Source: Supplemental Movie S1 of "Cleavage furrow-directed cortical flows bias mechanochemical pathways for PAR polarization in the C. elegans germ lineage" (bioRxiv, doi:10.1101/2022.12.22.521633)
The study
The authors ask how PAR proteins become polarized in the germline precursor cells of the early C. elegans embryo, mainly P1, and whether the mechanisms known from the one-cell zygote are used again. The zygote divides asymmetrically into AB and P1, which touch at a cell contact; the contact side is the anterior of P1.

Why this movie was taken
It is part of the basic description of P1, with no perturbation. One live embryo carries endogenously tagged mCherry::PAR-2 (a posterior PAR protein) and PAR-6::mNG (an anterior PAR protein). Midsection confocal images, shown in greyscale: PAR-2 on top, PAR-6 below, same embryo. AB appears to be the left cell and P1 the right (inferred, not labelled). At the contact, AB and P1 membranes coincide, so signals cannot be assigned to one cell. The movie runs from cytokinesis of the zygote to nuclear envelope breakdown in P1; the printed clock runs from 0.0 to 11.5 min over 24 frames (about 0.5 min apart). Scale bar 10 µm.

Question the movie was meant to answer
Where are PAR-2 and PAR-6 in P1 over this period, and does either distribution change, when and where?

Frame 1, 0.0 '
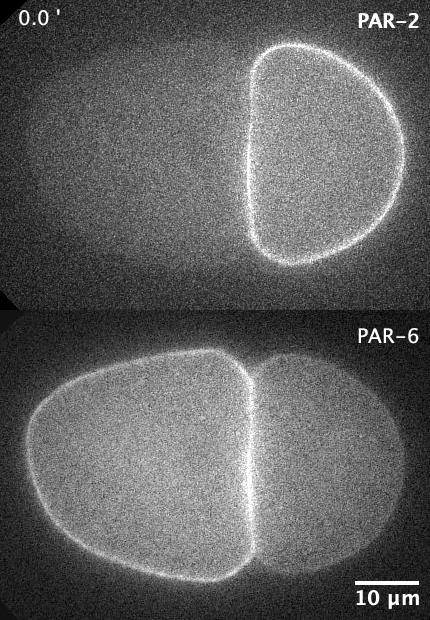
The zygote has just partitioned its two PAR domains between its daughters, so AB and P1 begin with opposite cortices, but P1 shows no clear polarity of its own yet. In the zygote, sperm-centrosome cues and actomyosin flow clear anterior PARs from the posterior cortex. PAR-6 works with PKC-3, which phosphorylates PAR-2 and drives it off the membrane, while PAR-2 protects its domain, partly by recruiting PAR-1 [PMC5563072]. P1 must build such a pattern again so that its own division is asymmetric and germline determinants pass to a single daughter. The movie asks when and where that happens, and whether the contact side, P1's anterior, differs from the rest.

At this moment PAR-2 rings P1 almost evenly, including the contact, while AB's free cortex has no detectable PAR-2. PAR-6 lines AB's cortex and is strongest at the contact. P1 holds PAR-6 almost entirely in its cytoplasm: its free cortex is no brighter than the interior, so any cortical PAR-6 there would have to be loaded later. The contact PAR-2 probably belongs to P1, given AB's bare cortex. The contact PAR-6 could be AB's alone or include some from P1, because the two membranes are not resolved, so it does not show that P1 has an anterior domain.

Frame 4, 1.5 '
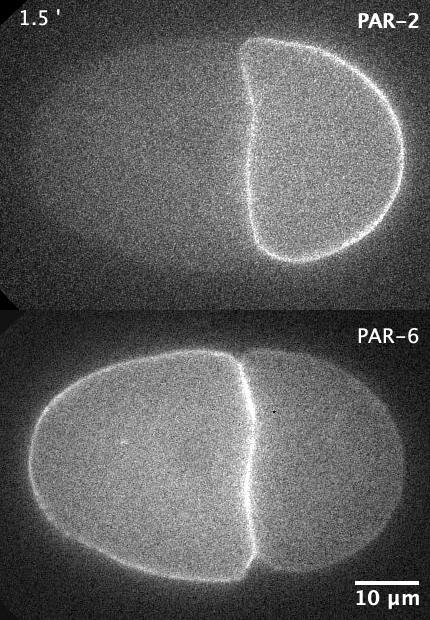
AB and P1 are relaxing from the rounded shapes of cytokinesis and pressing together. The cleft at one edge closes, and the contact lengthens and bends as P1 spreads along AB there. This probably reflects falling cortical tension after division plus growing adhesion inside the confining eggshell.

In P1, PAR-2 may be starting to lose ground at the contact. It was about as strong there as elsewhere at 0.0 min, but by 1.5 min the contact line is thinner and about a sixth weaker, while the posterior free cortex has not dimmed. The change is small, and tilting or stretching of the contact could contribute, so it is only a first hint of asymmetry. If real, it could come from PKC-3 displacing PAR-2 or from cortical flow toward the posterior; these images cannot separate the two.

PAR-6 does not mirror this: it remains strong at the contact, still unassignable to either cell, and P1's free cortex still carries none that stands out from the cytoplasm.

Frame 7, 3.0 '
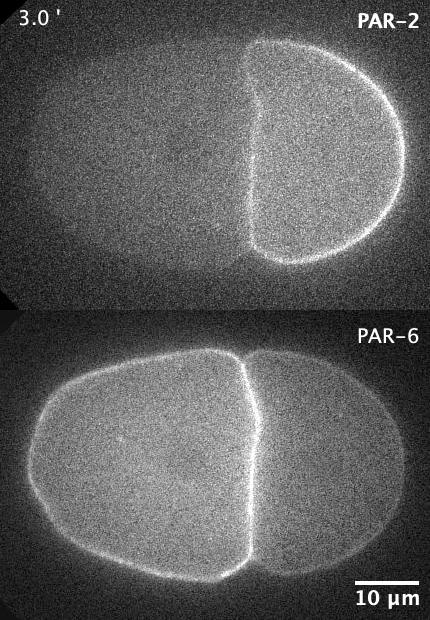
P1 is now becoming polarized: PAR-2 keeps leaving its anterior side, which supports the earlier hint of asymmetry. Over these 1.5 min, contact PAR-2 drops by more than a third, most on the stretch where P1 spread over AB. It also fades around the adjoining corner and onto the free cortex, where the bright rim now begins about 9 µm from the contact, against 3–4 µm at the opposite corner. The posterior free cortex stays bright. Photobleaching should dim the whole rim, so local loss is more likely, although the tilt of the contact may exaggerate the unevenness.

PAR-6 stays strong along the whole contact, where AB's signal would hide any change in P1. On P1's free cortex a faint PAR-6 rim is just emerging by 3.0 min, on the flanks and also at the posterior, where PAR-2 is strong. P1 is therefore probably starting to load PAR-6 from its cytoplasm, and it does so after PAR-2 has begun to leave and not only where PAR-2 has left. PKC-3 at the contact may already displace PAR-2; flow carrying PAR-2 away remains possible, though the posterior cortex shows no clear gain.

In AB, a faint dark patch excluding both proteins is probably the re-forming nucleus, which would fit entry into interphase.

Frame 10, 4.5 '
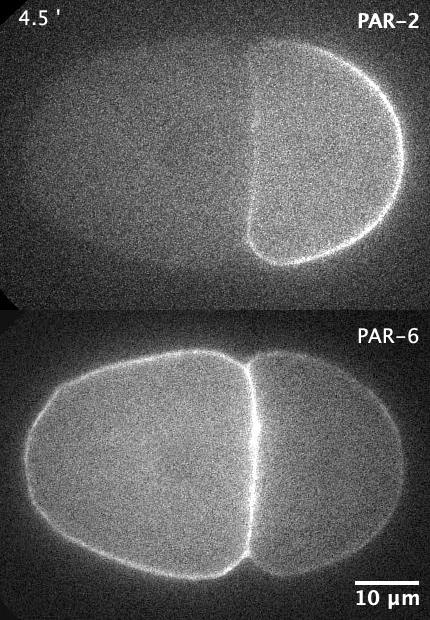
P1 now has a clear anterior–posterior difference, because PAR-2 has been largely lost from its contact side. Between 3.0 and 4.5 min the contact line fades to a weak, patchy trace, about 30% of its strength at birth, while PAR-2 on the posterior free cortex stays bright. The contact straightens over the same period and PAR-6 remains strong along it, so tilt or defocus is now a poor explanation for the loss.

The clearing stays lopsided. PAR-2 is dim around the corner where P1 spread over AB and on about 10 µm of free cortex beyond it, but persists around the opposite corner, so P1's PAR-2 domain is skewed relative to the contact. Loss therefore isn't confined to membrane touching AB. P1's cytoplasmic PAR-2 has risen by about a tenth since birth, which fits PAR-2 detaching in place, perhaps through PKC-3, while flow could help pull back the free-cortex edge.

P1 is at the same time loading PAR-6 onto its own cortex. The rim that was barely emerging at 3.0 min is now a distinct thin line around the whole free cortex, including the posterior pole, so PAR-6 and PAR-2 overlap there. AB does not touch this membrane, so the PAR-6 is P1's. P1's cytoplasmic PAR-6 has fallen by over a fifth since birth while AB's has hardly changed, so the rim may draw on that pool. PAR-6 loading has begun without yet being polarized.

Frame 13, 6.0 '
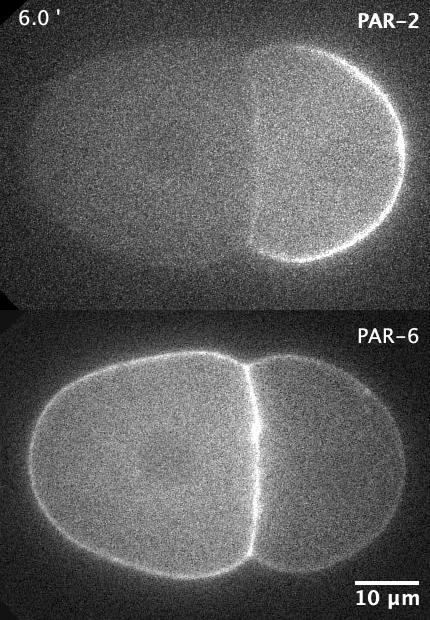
P1 is completing the clearing of PAR-2 from its anterior side and confining it to a posterior cap. The patchy trace along the contact fades to barely above cytoplasm. The corner that had held on to PAR-2 now also loses its contact-side stretch, so PAR-2 there stops near the edge of the contact. At the opposite corner the cap's edge has stopped retreating, about 10 µm back along the free cortex, which keeps the cap skewed.

PAR-2 looks somewhat brighter around the posterior by 6.0 min. If that lasts, it suggests redistribution as well as loss, by flow or by detached PAR-2 rebinding posteriorly. A single midsection cannot tell these apart.

P1's own PAR-6 rim persists around the free cortex and begins to favour the anterior. It brightens most next to the extensively cleared corner and along that flank, where it includes a small bright cluster, and stays weaker at the posterior pole. PAR-6 is thus building up where PAR-2 has withdrawn, in the order PAR-2 loss first and PAR-6 bias second. At the contact, PAR-6 gathers into a local swelling near the earlier bend; whether P1 contributes to the contact signal is still hidden by AB.

In AB, the PAR-6-excluding patch is larger and clearer, probably the interphase nucleus growing.

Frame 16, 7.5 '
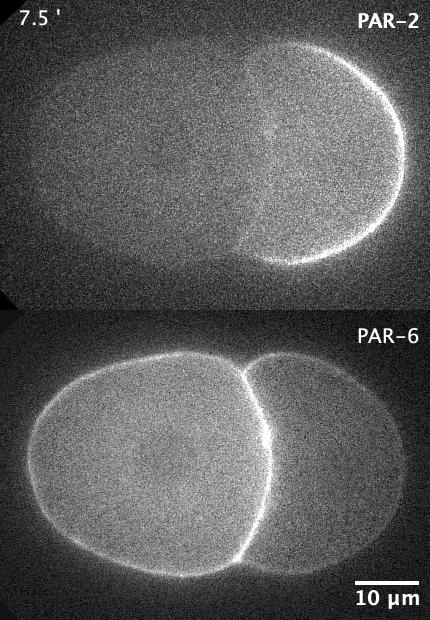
P1 is now polarizing its cortical PAR-6. The thin PAR-6 rim fades from the posterior pole and the flanks, close to the cytoplasmic level by 7.5 min at the pole, while it holds on or strengthens on the PAR-2-poor free cortex by the extensively cleared corner. AB does not overlap this cortex, so it is P1's own anterior PAR-6, reached by loading broadly and then withdrawing from where PAR-2 is strong. PAR-1 in the PAR-2 domain, which phosphorylates PAR-3 in zygotes [PMC5563072], or anterior-directed flow could drive the withdrawal. The contact signal remains unassignable.

The PAR-2 cap persists, and PAR-2 is almost gone from the contact, apart from a faint spot next to the PAR-6-rich spot, where membrane may be folded. At the corner that had retained PAR-2, the bright cap no longer reaches the contact: the corner shifts toward AB while the cap's edge moves little. The gap could therefore come from reshaping as much as from further PAR-2 removal.

Meanwhile the contact bows steadily into P1. In other work this late two-cell bulge comes from AB's higher internal pressure, produced by its higher actomyosin cortical tension [PMC3254656]. No mitotic sign is visible yet.

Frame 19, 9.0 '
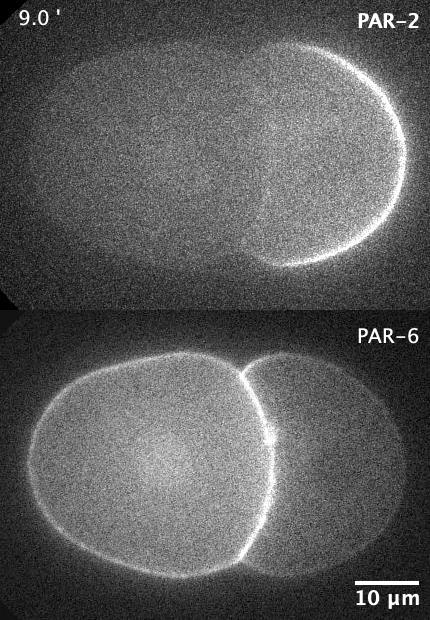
AB has entered mitosis ahead of P1, and its nuclear envelope has very probably become permeable. The PAR-6-excluding patch in AB is still visible at 8.0 min, blends into the cytoplasm by 8.5, and is brighter than its surroundings at 9.0. Loss of the barrier would let PAR-6 in, but not by itself concentrate it. In zygotes, free mNeonGreen enters the spindle region after envelope breakdown without obvious accumulation, whereas tubulin and even dextran do accumulate [PMC9273622]. The excess therefore probably reflects some retention of PAR-6, specific or not; PAR-2 brightens weakly in the same place. In other work, AB divides about 2 min before P1 because of PAR-dependent differences in cell-cycle regulators [PMC7859328].

P1 shows no comparable breakdown and finishes separating its two PAR domains. PAR-2 stays in the posterior cap, with only a faint, fluctuating contact trace. PAR-6 is now lost from the posterior free cortex, where no rim stands above the cytoplasm by 9.0 min, and remains as a clear line only near the more extensively cleared corner. P1's own cortical PAR-6 is therefore anterior at this level of the cell, with its share of the contact still hidden.

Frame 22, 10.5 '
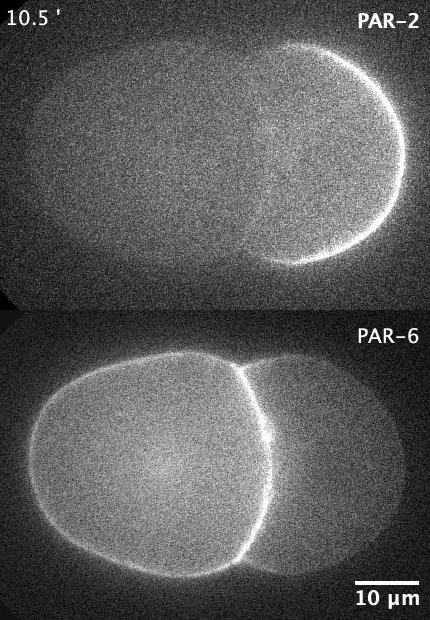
P1 is maintaining the polarity it has built rather than changing it further, while AB moves on through mitosis. The PAR-2 cap stays bright around the posterior, the contact carries only a barely detectable trace, and the cap's edges shift no more than they fluctuate between time points. Clearing has therefore reached a near-steady state, probably held by mutual exclusion with continued exchange between cortex and cytoplasm.

P1 keeps its cortical PAR-6 only near the more extensively cleared corner, where the line is somewhat weaker than at 9.0 min; the rest of the free cortex shows no rim above the cytoplasm. At that corner the notch between the cells becomes shallower and P1's surface flattens, probably through a shift in tension between AB and P1, without PAR-2 returning. PAR-6 remains strong but unassignable at the contact.

In AB, the central PAR-6 enrichment persists to 10.0 min, then looks weaker and more diffuse by 10.5. PAR-6 may be mixing out of the former nuclear space as the spindle forms, although no spindle is labelled. P1 still shows no clear nuclear envelope breakdown, but its nucleus is poorly outlined here.

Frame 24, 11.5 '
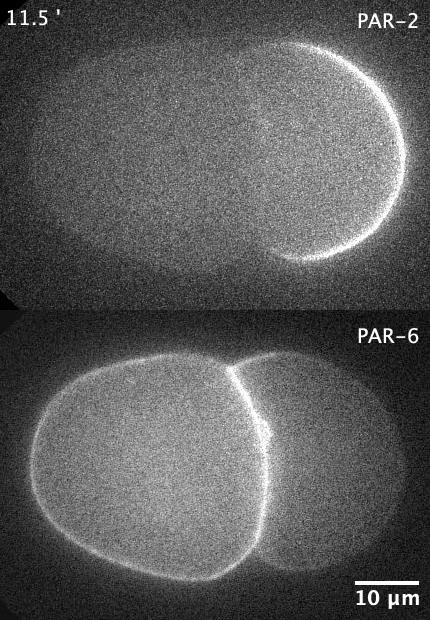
AB abruptly skews between 11.0 and 11.5 min, having hardly moved in the preceding half minute. Its side next to the less extensively cleared P1 corner bulges posteriorly, while the opposite corner slips anteriorly, tilting the contact. In other work, AB's spindle skews by about 37° during its division, and the rotation is driven by chiral counter-rotating flows of its actomyosin cortex rather than by spindle elongation [PMC7394549]. AB is therefore probably in anaphase, although neither spindle nor myosin is labelled. Its central PAR-6 enrichment becomes still more diffuse.

P1 keeps its polarity through this deformation. The PAR-2 cap stays bright and mostly in place, so the PAR-2-poor free cortex lengthens at the corner that slips anteriorly, while the opposite corner is pushed toward the cap. Along the longer stretch the PAR-6 line is somewhat clearer than at 10.5 min, although stretching and tilt may add to it, and the posterior cortex still carries none above the cytoplasm.

P1 thus reaches the end of the movie, stated to be nuclear envelope breakdown but not resolvable here, with PAR-2 cleared from its anterior and retained posteriorly, and with its own free-cortex PAR-6 left only beside the contact. Its share of the contact PAR-6 remains unknown.

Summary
The zygote gives P1 a cortex rich in PAR-2 all round, and P1 turns this into opposed PAR domains within one cell cycle, clearing PAR-2 first and polarizing PAR-6 second. At 0.0 min PAR-2 rings P1, contact included, while P1's PAR-6 is cytoplasmic. PAR-2 at the contact may be weakening by 1.5 min, is clearly lost at 3.0, and falls to about 30% by 4.5 and near cytoplasm by 6.0; the free cortex at one corner also clears. The cap then persists to 11.5 min, even as AB bows into P1 and skews. P1 meanwhile loads PAR-6 onto its own free cortex: a rim emerges around 3.0 min, surrounds the free cortex by 4.5, posterior pole included, then fades from the posterior between about 6.5 and 8.5 and remains only near the more cleared corner.

In the zygote, PKC-3 with PAR-6 displaces PAR-2, while PAR-2 recruits PAR-1, which excludes anterior PARs [PMC5563072]. The same antagonism probably operates here, perhaps with cortical flow, but this unperturbed movie cannot show the mechanism. AB's nuclear PAR-6 exclusion ends by 8.5 min, consistent with its mitosis starting before P1's.

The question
The movie answers the question clearly for PAR-2. It starts around all of P1 (0.0 min), leaves the contact and nearby cortex mainly between 1.5 and 6.0 min (compare 0.0, 3.0 and 6.0), and stays posterior afterwards (9.0, 11.5). P1 therefore does not simply inherit its PAR-2 pattern; it forms it after birth.

For PAR-6 the free cortex gives an answer: none above cytoplasm at 0.0, an all-round rim at 4.5, an anterior bias at 6.0–7.5, and no posterior rim from 9.0. Cortical PAR-6 thus polarizes after PAR-2, and in the zygote's reverse manner, since it is loaded before it is segregated. The contact is bright in every frame but AB's membrane hides P1's share. In the paper's companion movie in which AB is bleached, PAR-6 builds up at the contact over the next 5.5 min, so P1 can supply some; its amount and timing in this embryo are not known.

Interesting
1. P1 clears PAR-2 lopsidedly: from 3.0 min the cap starts about 10 µm from the contact at one corner and about 4 µm at the other. The companion wild-type embryo, imaged after drug washout, also clears one corner more, but later and less. The clearing centre may not be set by contact alone; centrosome position or flow could bias it. The skew is clear, its cause a guess. Imaging cortical myosin and centrosomes in three dimensions across many embryos, and P1 isolated from AB, would test this.

2. A PAR-6-rich swelling sits on the contact near its earlier bend, standing out from 4.5–5.0 min onward, with faint PAR-2 beside it at 7.5. It could be a membrane fold or the midbody remnant, which P1 inherits from the first division [PMC6983721]; its late appearance and off-centre place fit a fold somewhat better. Its identity is uncertain. A membrane marker plus a midbody marker would decide.

3. PAR-6 becomes enriched in AB's former nuclear region at 9.0–10.0 min, then disperses. Free mNeonGreen does not visibly accumulate there in zygotes, though dextran does [PMC9273622], so mere entry is a poor explanation. Confidence is high for enrichment, low for specific binding. Free mNG in AB and a tubulin marker would help separate retention from spindle binding.

